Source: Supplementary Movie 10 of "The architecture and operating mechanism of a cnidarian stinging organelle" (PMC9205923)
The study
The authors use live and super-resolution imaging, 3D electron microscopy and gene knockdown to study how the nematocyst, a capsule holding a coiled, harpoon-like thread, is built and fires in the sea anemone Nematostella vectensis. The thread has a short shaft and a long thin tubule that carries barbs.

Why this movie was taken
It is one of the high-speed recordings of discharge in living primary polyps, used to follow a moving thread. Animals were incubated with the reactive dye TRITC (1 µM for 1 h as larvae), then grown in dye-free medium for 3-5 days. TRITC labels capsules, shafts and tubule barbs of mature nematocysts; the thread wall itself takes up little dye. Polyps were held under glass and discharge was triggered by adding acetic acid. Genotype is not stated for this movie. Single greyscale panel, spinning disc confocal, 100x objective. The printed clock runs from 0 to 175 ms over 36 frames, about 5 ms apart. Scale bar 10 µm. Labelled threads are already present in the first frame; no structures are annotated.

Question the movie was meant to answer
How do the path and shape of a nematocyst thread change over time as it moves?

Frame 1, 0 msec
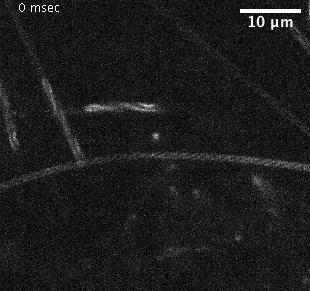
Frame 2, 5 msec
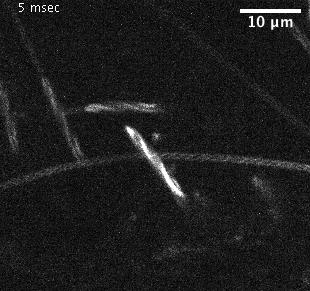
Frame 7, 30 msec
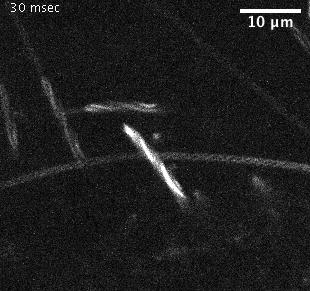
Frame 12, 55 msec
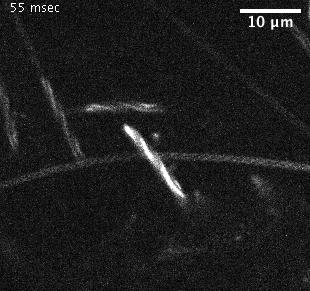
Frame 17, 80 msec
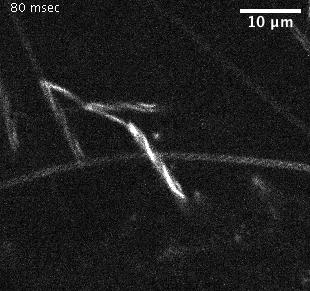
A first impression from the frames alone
Discharge appears to pause for about 50 ms near the shaft-to-tubule transition, then restarts in one frame interval. Seen: a roughly 15 µm stranded shaft appears within 5 ms and shows no in-plane advance through 55 ms. About 13 µm of thin process is present at 60 ms. Shaft length is about the same before and after the restart. Inference: if the shaft had stayed unturned until 60 ms, its eversion should probably have altered its length, so the hold more likely lies at the start of tubule eversion. This would mean stored pressure does not guarantee continuous discharge and that a stage can be held and released. Obstruction, acid-damaged capsule, compression under glass, or growth out of plane are alternatives.

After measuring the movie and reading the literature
Stinging thread halts halfway through firing, then restarts
One sea-anemone stinging thread shot out its thick base, stood still in the filmed plane for about 50 thousandths of a second with no thin tube visible, and then showed 13 micrometres of thin tube within one 5-millisecond frame; whether it was blocked, delayed from within or briefly growing out of focus cannot be told from this movie.

What could not be tested comes first. One focal plane cannot rule out tubule growing above or below it, and nothing in this file separates a blocked thread from one delayed from within.

A nematocyst throws out a stiff shaft, which turns inside out, and a long thin tubule then follows through it. One of the two threads that fire in this movie stopped between those steps. Its shaft appears in frame 2, and from frame 3 to 12 the tip moves about 0.1 µm. The frames are real, with fresh noise in each. Signal ahead of the tip is 24.6 during the hold, against 22.2 before firing and 94 afterwards. In frame 13, 13 µm of tubule is present and the shaft tip begins to swing aside. The other thread shows shaft and tubule within one frame interval.

Where did it stop? In Movie 5 a shaft changes from a dense rod of about 13.8 µm to an open helix of about 18.6 µm in one interval. No such change happens at this restart, so the shaft had probably everted already and the hold lay at the start of the tubule. Against this, the shaft, at 15-16 µm, is shorter than its everted neighbour of 18.2 µm, and its brightness hides whether the helix is open. I put the location at about 65%.

Does it repeat? A still hold with restart occurs in 1 of the 10 discharges compared. Movie 6 adds one looser case: the tip creeps about 4 µm in 40 ms, then runs on. Three other scored threads there go straight on, and one seems to stop but may have left focus. Movies 5, 7 and 11 show no hold. This is an occasional event, not a normal stage.

The cause is unknown. After release the same thread slowed to about 0.1 µm/ms and looped back, and the authors label it possibly blocked, so a temporary block is slightly favoured. The wider claim, that stored pressure can be held and released at a set stage, is not supported by one thread.

The paper uses this movie for the later loops and for obstacles. It proposes that the tubule starts when the connector is released and shows a fixed thread with only a stub. I did not find the hold described, but Supplementary Fig. 5 and Figs. 1, 3 and 4 were not seen as images. Searches found no report; the classic kinetics papers were not available.

Fast multi-plane imaging of many discharges, free against compressed, would settle it.

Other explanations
(1) Tubule grew out of focus and swung into plane at 60 ms: about 20%. For: one optical plane, thin dim tubule, the shaft tip does move sideways from f13, near-tip signal very slightly up in the hold. Against: in-focus tip; ahead-of-tip signal at most 2-3% of later; flat shaft brightness until f13; Movie 5 shows about 16 µm of tubule within one 5 ms interval (hand estimate from the sheet), so 13 µm in 5 ms is an ordinary rate. (2) Hold with the shaft not yet fully everted: about 15-20%. For: shorter than the 18.2 and 18.6 µm everted shafts. Against: no lengthening or pattern change at restart. (3) Duplicate frames, splice or display artefact: below 2%. (4) Acid, dye or compression damage slowing this one capsule: not separable; a field-wide effect is unlikely because the second thread fired normally 45 ms later. (5) Another nematocyst's tubule crossing the tip: below 3%; it joins the shaft tip and the shaft bends in the same frame.

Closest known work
Nearest opened: PMC9205923 (the source; opened). Same: staged discharge, a stub at the everted shaft in fixed threads, blocked or arrested tubule eversion. Left as new: the timing of one live thread that stands still about 50 ms near the shaft-tubule junction and then restarts. PMC7526891 (opened by keyword): cargo nuclei pause in the microsporidian polar tube in all seven movies; different organelle and the pause is of cargo. PMC3944512 (opened by keyword): Nematostella tubules enter skin only up to 40 of 100-180 µm; no kinetics. PMC6722915 (opened by keyword): five-stage theory; no pause in the passage returned. Not opened: the classic discharge-kinetics papers (Holstein and Tardent; Godknecht and Tardent; Nuechter 2006), which could already describe such an interval.

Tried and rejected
Repeated frames: rejected. Tip creep in the hold: none beyond about 0.1 µm after f3, though the trailing edge drifts. In-plane tubule ahead of tip: at most 2-3%. Shaft eversion at restart: not supported by length or pattern, but absolute length is short for an everted shaft. Steady post-release dimming as a sign of material leaving: withdrawn, since the fixed-axis fall is partly sideways swing and the wide window recovers. Movie 6: two events (42R, and the one at f188) not scored because dim or overlapping; the detector has a brightness threshold and can miss dim events; the thread that seems to stop about 4 µm past its shaft (42L) fades and may have left focus; event 72 tip positions from f83 are confounded by a crossing shaft, so its restart rests on viewed frames. Speeds there are hand arithmetic from a check at about 29.5 px per 10 µm; the last script did not run (call limit).

